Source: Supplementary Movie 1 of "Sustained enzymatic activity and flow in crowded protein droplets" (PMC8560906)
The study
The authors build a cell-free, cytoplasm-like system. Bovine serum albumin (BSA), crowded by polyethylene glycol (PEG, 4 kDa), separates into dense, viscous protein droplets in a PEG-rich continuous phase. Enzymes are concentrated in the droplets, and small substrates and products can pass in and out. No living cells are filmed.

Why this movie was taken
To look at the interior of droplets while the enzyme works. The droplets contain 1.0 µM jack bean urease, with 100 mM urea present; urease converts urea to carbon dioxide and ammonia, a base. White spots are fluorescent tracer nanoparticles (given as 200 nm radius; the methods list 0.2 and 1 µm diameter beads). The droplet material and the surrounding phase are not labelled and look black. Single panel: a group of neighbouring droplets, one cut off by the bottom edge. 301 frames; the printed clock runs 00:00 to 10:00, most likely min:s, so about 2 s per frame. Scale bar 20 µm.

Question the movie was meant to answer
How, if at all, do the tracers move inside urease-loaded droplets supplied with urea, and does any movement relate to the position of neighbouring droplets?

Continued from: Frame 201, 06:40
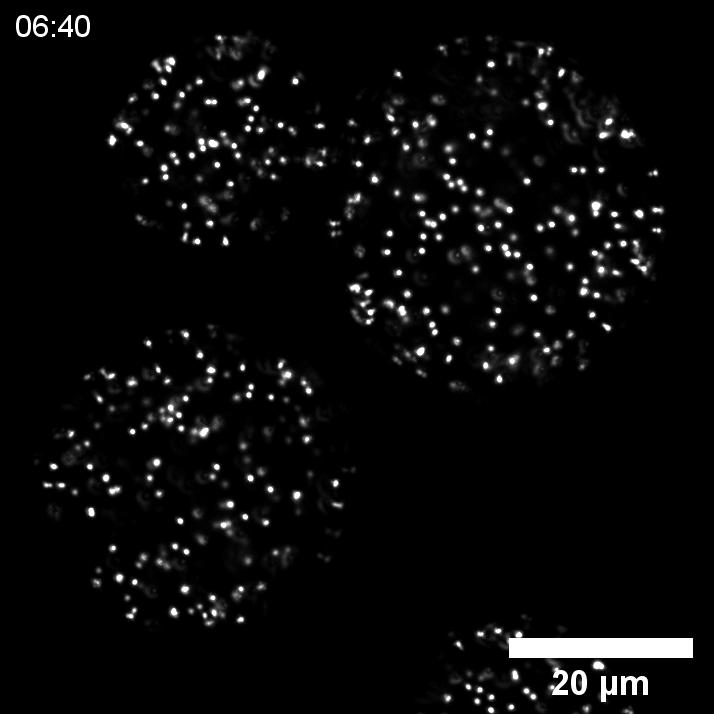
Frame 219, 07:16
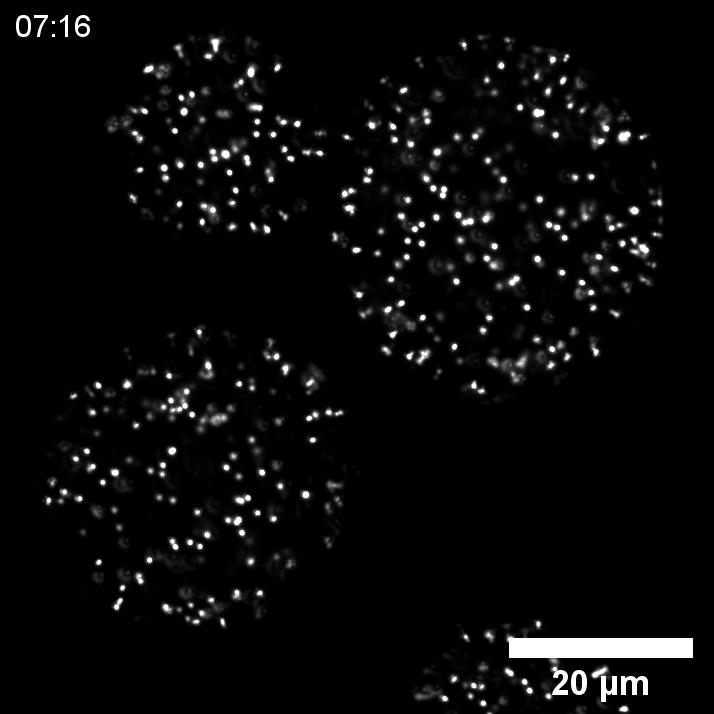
The large droplet now feeds fluid from its rear turn into the forward stream. Two beads inside the upper rear flank, which earlier sank almost straight down, now curve toward the neighbours, travelling about 1.3 µm in 36 s as a companion blurs out of plane. Farther forward, a mid-droplet trio advances about 2.2 µm (0.06 µm/s). Lower core beads still head obliquely toward the lower droplet, and several blur near that face, probably turning out of plane.

The lower droplet's core advances nearly 2 µm toward the large one, and new beads sharpen at its facing surface, consistent with fluid surfacing there. Its left and bottom rims slip rearward by nearly 2 µm. The small droplet's core moves about 1.5 µm toward the group, still slower than early on. No bead visibly crosses the upper gap.

At this speed, one crossing of the large droplet takes most of ten minutes, whereas urea and ammonia should diffuse far faster. The circulation therefore probably barely disturbs the product gradient, so changes in speed should follow changes in reaction or material, not stirring.

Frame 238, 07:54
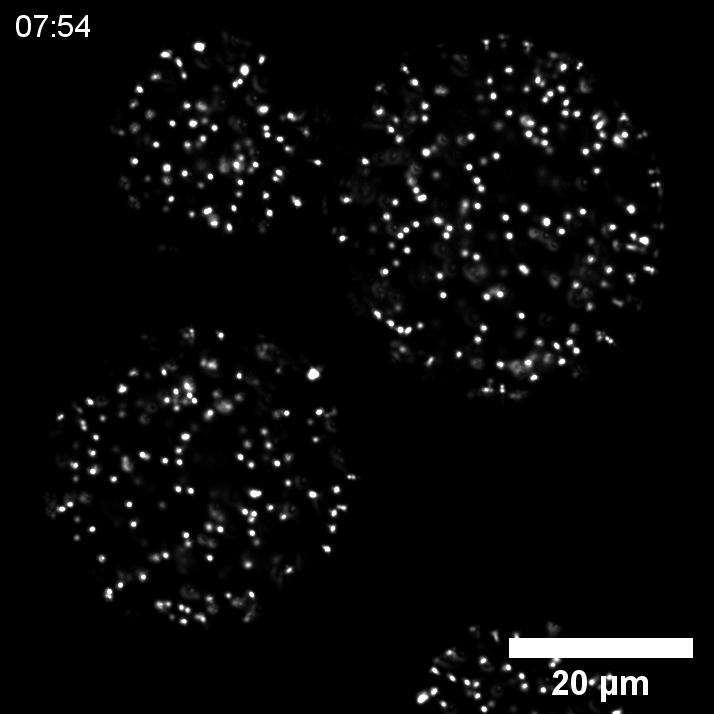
The large and lower droplets are now both delivering core fluid to the surfaces they turn toward each other. On the lower droplet's facing pole, a blurred clump sharpens into one bright bead about midway through the interval while shifting less than 1 µm. On the large droplet's corresponding face, a hazy patch resolves into a row of sharp beads along the edge. Appearance with little sideways travel fits fluid rising through the plane to a stagnation region.

Supply from behind continues. The large droplet's upper mid-core trio advances 2 to 2.4 µm in 38 s (about 0.06 µm/s) in formation, while a tight pair below it separates to about 1.5 µm, showing local strain. Its top and bottom rims slip back 1.5 to 2.4 µm. The lower droplet's core advances about 1.9 µm. The small droplet's core and upper rim still oppose each other, but its core has slowed to about 0.03 µm/s, half its early pace. No bead visibly crosses the upper gap.

Urease works fastest near pH 7 (PMC9007528), so its own ammonia should eventually slow it. Such self-limitation, falling urea or a shifted section could each explain the small droplet's loss, and the beads cannot tell them apart.

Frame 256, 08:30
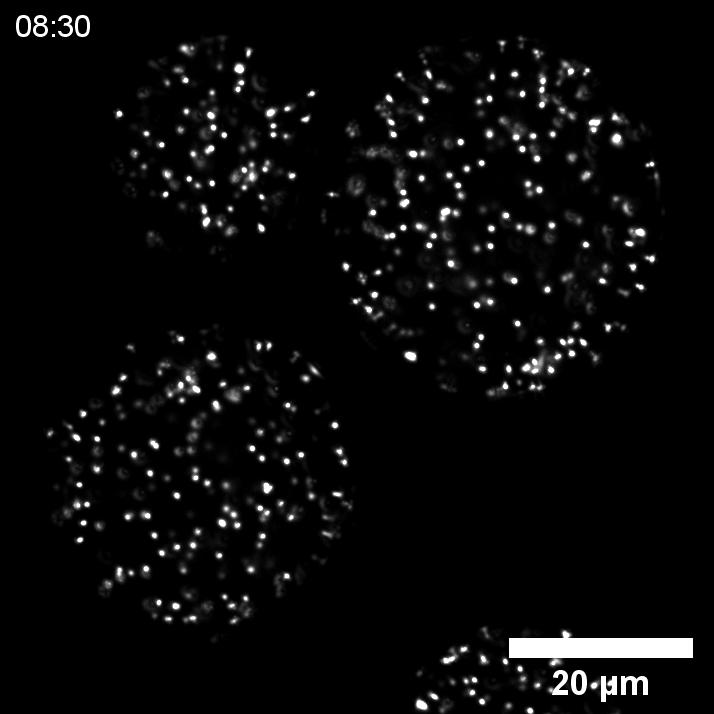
Surface fluid on the large droplet now appears to part on the side toward the lower droplet, as expected where a core stream hits an interface and divides. A hazy patch there sharpens into one bright bead while sliding about 1.4 µm rearward along the edge. Beads just on the other side seem to creep about 1 µm along the edge toward the small droplet, while those between them blur with little travel. On the lower droplet's opposing pole, the bead that surfaced earlier fades almost in place, so fluid is probably turning out of plane there too.

The cores keep feeding these faces. The large droplet's mid-core trio advances about 2 µm in 36 s (0.06 µm/s) and the lower droplet's core about 1.6 µm, but the small droplet's core only about 1.2 µm. No bead visibly crosses the upper gap.

After more than eight minutes the loops are intact but easing: the small droplet's core runs at half its early speed and the large droplet's is slightly below its peak. Urease probably still sustains lopsided interfacial stress, perhaps a weaker one, although the chemical signal remains unmeasured.

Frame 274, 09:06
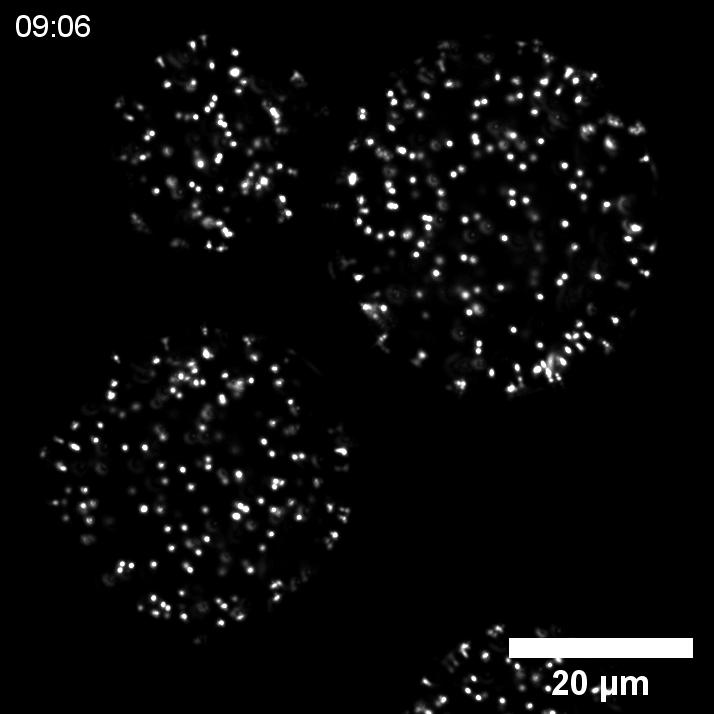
The large droplet's core stream is now surfacing at its face toward the small droplet. A blurred ring just inside that face sharpens into one bright spot while shifting less than 1 µm, and hazy chains around it resolve into sharp beads, as expected for fluid rising through the plane as it turns along the interface. At the face toward the lower droplet, the bright spot slides about 1 µm rearward and loosens into a blurred pair, so it was probably a small clump, not the single bead I described, now being strained as it leaves the dividing point.

The rear loop still closes. Bottom-rim beads slip rearward by 1 to 2 µm, and a bright bead inside the upper rear flank sinks inward by nearly 1 µm. The mid-core trio advances about 2 µm in 36 s (0.055 µm/s), and the lower droplet's core about 1.6 µm as its left rim slides back. The small droplet's core gains only about 1 µm.

No bead visibly crosses the upper gap. After nine minutes the circulation keeps its orientation, so urease probably still maintains the product gradient, but flow has weakened modestly in the large droplet and by about half in the small droplet's core.

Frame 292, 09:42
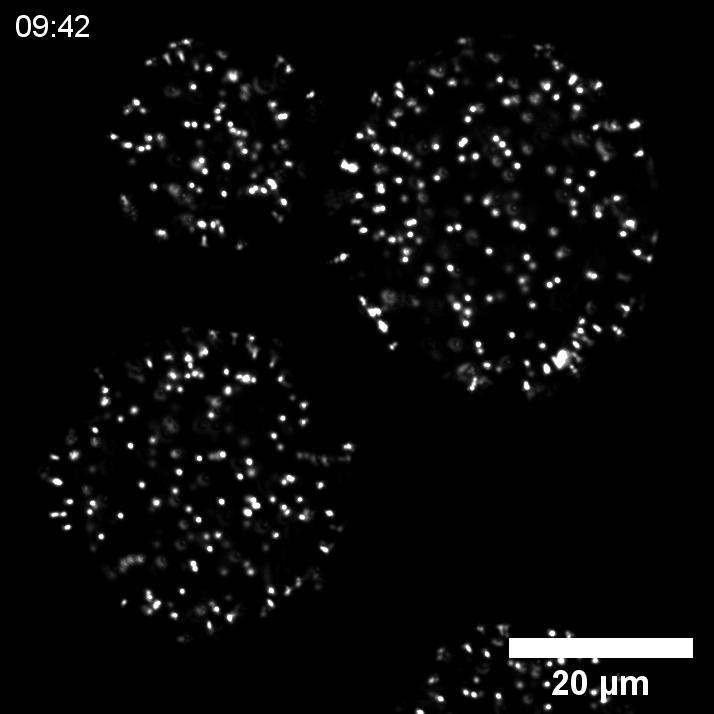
The large droplet's neighbour-facing surface is now spreading the fluid its core delivers. On the side toward the lower droplet, a compact clump with a faint tail resolves into a line of sharp beads along the edge, its rear end extending about 1 µm rearward. On the face toward the small droplet, the spot that had just surfaced slides about 1.3 µm up the interface and lengthens into a doublet. The surface is thus moving apart from a dividing line between the two neighbours.

On the lower rim, a loose cluster slips rearward by about 1.4 µm and becomes compact and bright. It sits on the widest part of the loop, where surface flow should neither spread nor converge strongly, so beads coming into focus probably explain the change better than gathering does. Core beads still advance about 1.8 µm in 36 s (0.05 to 0.06 µm/s) and the lower droplet's core about 1.5 µm, while the small droplet's core manages little more than 1 µm.

The large and small droplets remain unmerged. Near ten minutes urease probably still sustains a gradient, perhaps weaker than at its peak, but linking flow to catalysis needs a urea-free control.

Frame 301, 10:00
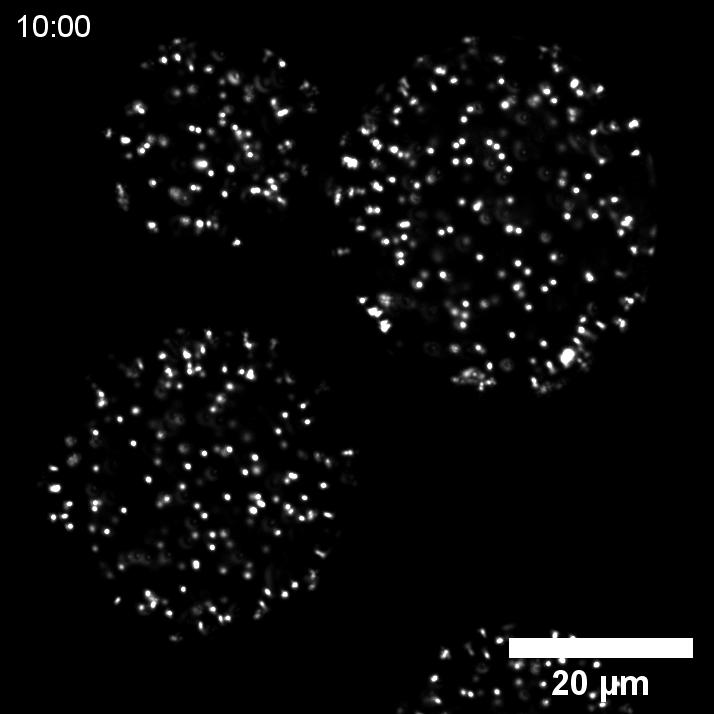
The droplets end the ten minutes still pumping their contents in neighbour-oriented loops, though less strongly than at their peak. In the large droplet, mid-core beads advance another 0.8 to 1.2 µm in 18 s (about 0.045 to 0.07 µm/s), while a bright clump on its lower rim slips rearward by about 0.6 µm. The bead line on the side facing the lower droplet barely moves, as expected near a stagnation region, and on the face toward the small droplet hazy beads sharpen almost in place as fluid surfaces.

The lower droplet's core gains 0.6 to 1 µm toward the large one while its left rim slides back. The small droplet's core advances about 0.6 µm, roughly half its early pace, as its lower rim retreats about 1 µm. The cut-off droplet's visible interior also creeps more slowly. The upper pair remains separate.

Neighbour position therefore clearly organises the flow here. Urease products creating an interfacial tension gradient remain the likeliest cause, and falling urea or rising pH could explain the easing, but testing that requires a urea-free control, an isolated droplet, and pH and tension measurements.

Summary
PEG-crowded albumin forms dense, membrane-free droplets in which urease splits urea entering from outside. Ammonia and carbon dioxide leave, and where neighbours share fluid the products probably accumulate, making each droplet's surroundings lopsided. The protein phase held nearly all the beads from 00:00. By 00:34 all four interiors were circulating: cores streamed toward neighbours while surface beads slid the opposite way along the flanks. Each droplet held one loop. In the large droplet, surface fluid parted at a front zone between its two neighbours (sharpest by 08:30 to 09:42) and sank back at the rear (06:40 to 07:16). Outlines stayed in place and nothing fused. Speeds were not constant. The large droplet's core ran at 0.06 to 0.07 µm/s and eased to about 0.05. The lower one's rose from 0.03 to 0.05 by 03:38, then eased slightly. The small one's fell from above 0.06 to 0.03, partly perhaps because its imaged section moved off the midplane. Sustained motion in such viscous fluid needs continuous forcing, most likely a Marangoni stress. In other work ammonia lowers these droplets' tension, bicarbonate raises it, and pinned droplets in an ammonia gradient flow the same way (PMC11082165).

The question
The tracers move collectively in persistent circulation, and its direction relates to neighbour position. The movie answers this descriptive question clearly for this group. The interval from 00:00 to 00:34 already shows droplet-specific directions with opposed cores and rims, and that to 10:00 shows persistence. The large droplet's core heads between its two close neighbours, the small one's between the large and lower droplets, the lower one's toward the large droplet, and the cut-off one's toward the lower. Outlines hold, so drift or Brownian motion cannot explain this. The cause is answered only partly: without a urea-free control, an isolated droplet, or pH and tension measurements, urease-driven Marangoni flow remains an inference.

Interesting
First, core directions look like a sum over neighbours. If every droplet pulls in proportion to its size and to the inverse square of distance, as for a product diffusing from each, the predicted axes of the three whole droplets fall within about 5 degrees of the measured ones. Confidence is high that neighbours add up, but low that size matters, because equal pulls fit almost as well. Pairs of controlled size and spacing, with pH imaging, would test it.

Second, the droplets change speed differently. The lower one's core and rim sped up together, which looks real. The small one's core halved while its rim slowed less, which suggests some true slowing plus a shifted section. Meanwhile the axes of the large and lower droplets turned by about 7 and 12 degrees away from the small one, as if its output had faded. Confidence is low. Volumetric tracking with pH imaging, and urea added late, would test it.

Third, the upper droplets stay apart for ten minutes despite a gap of a micrometre or two. In other work such active droplets swim together and coalesce on a non-adhesive surface but stay put when pinned (PMC11082165), so adhesion to the substrate may explain it. I am confident they do not merge, but less sure why. Filming the same droplets on a non-adhesive coating, with the protein phase labelled, would test it.

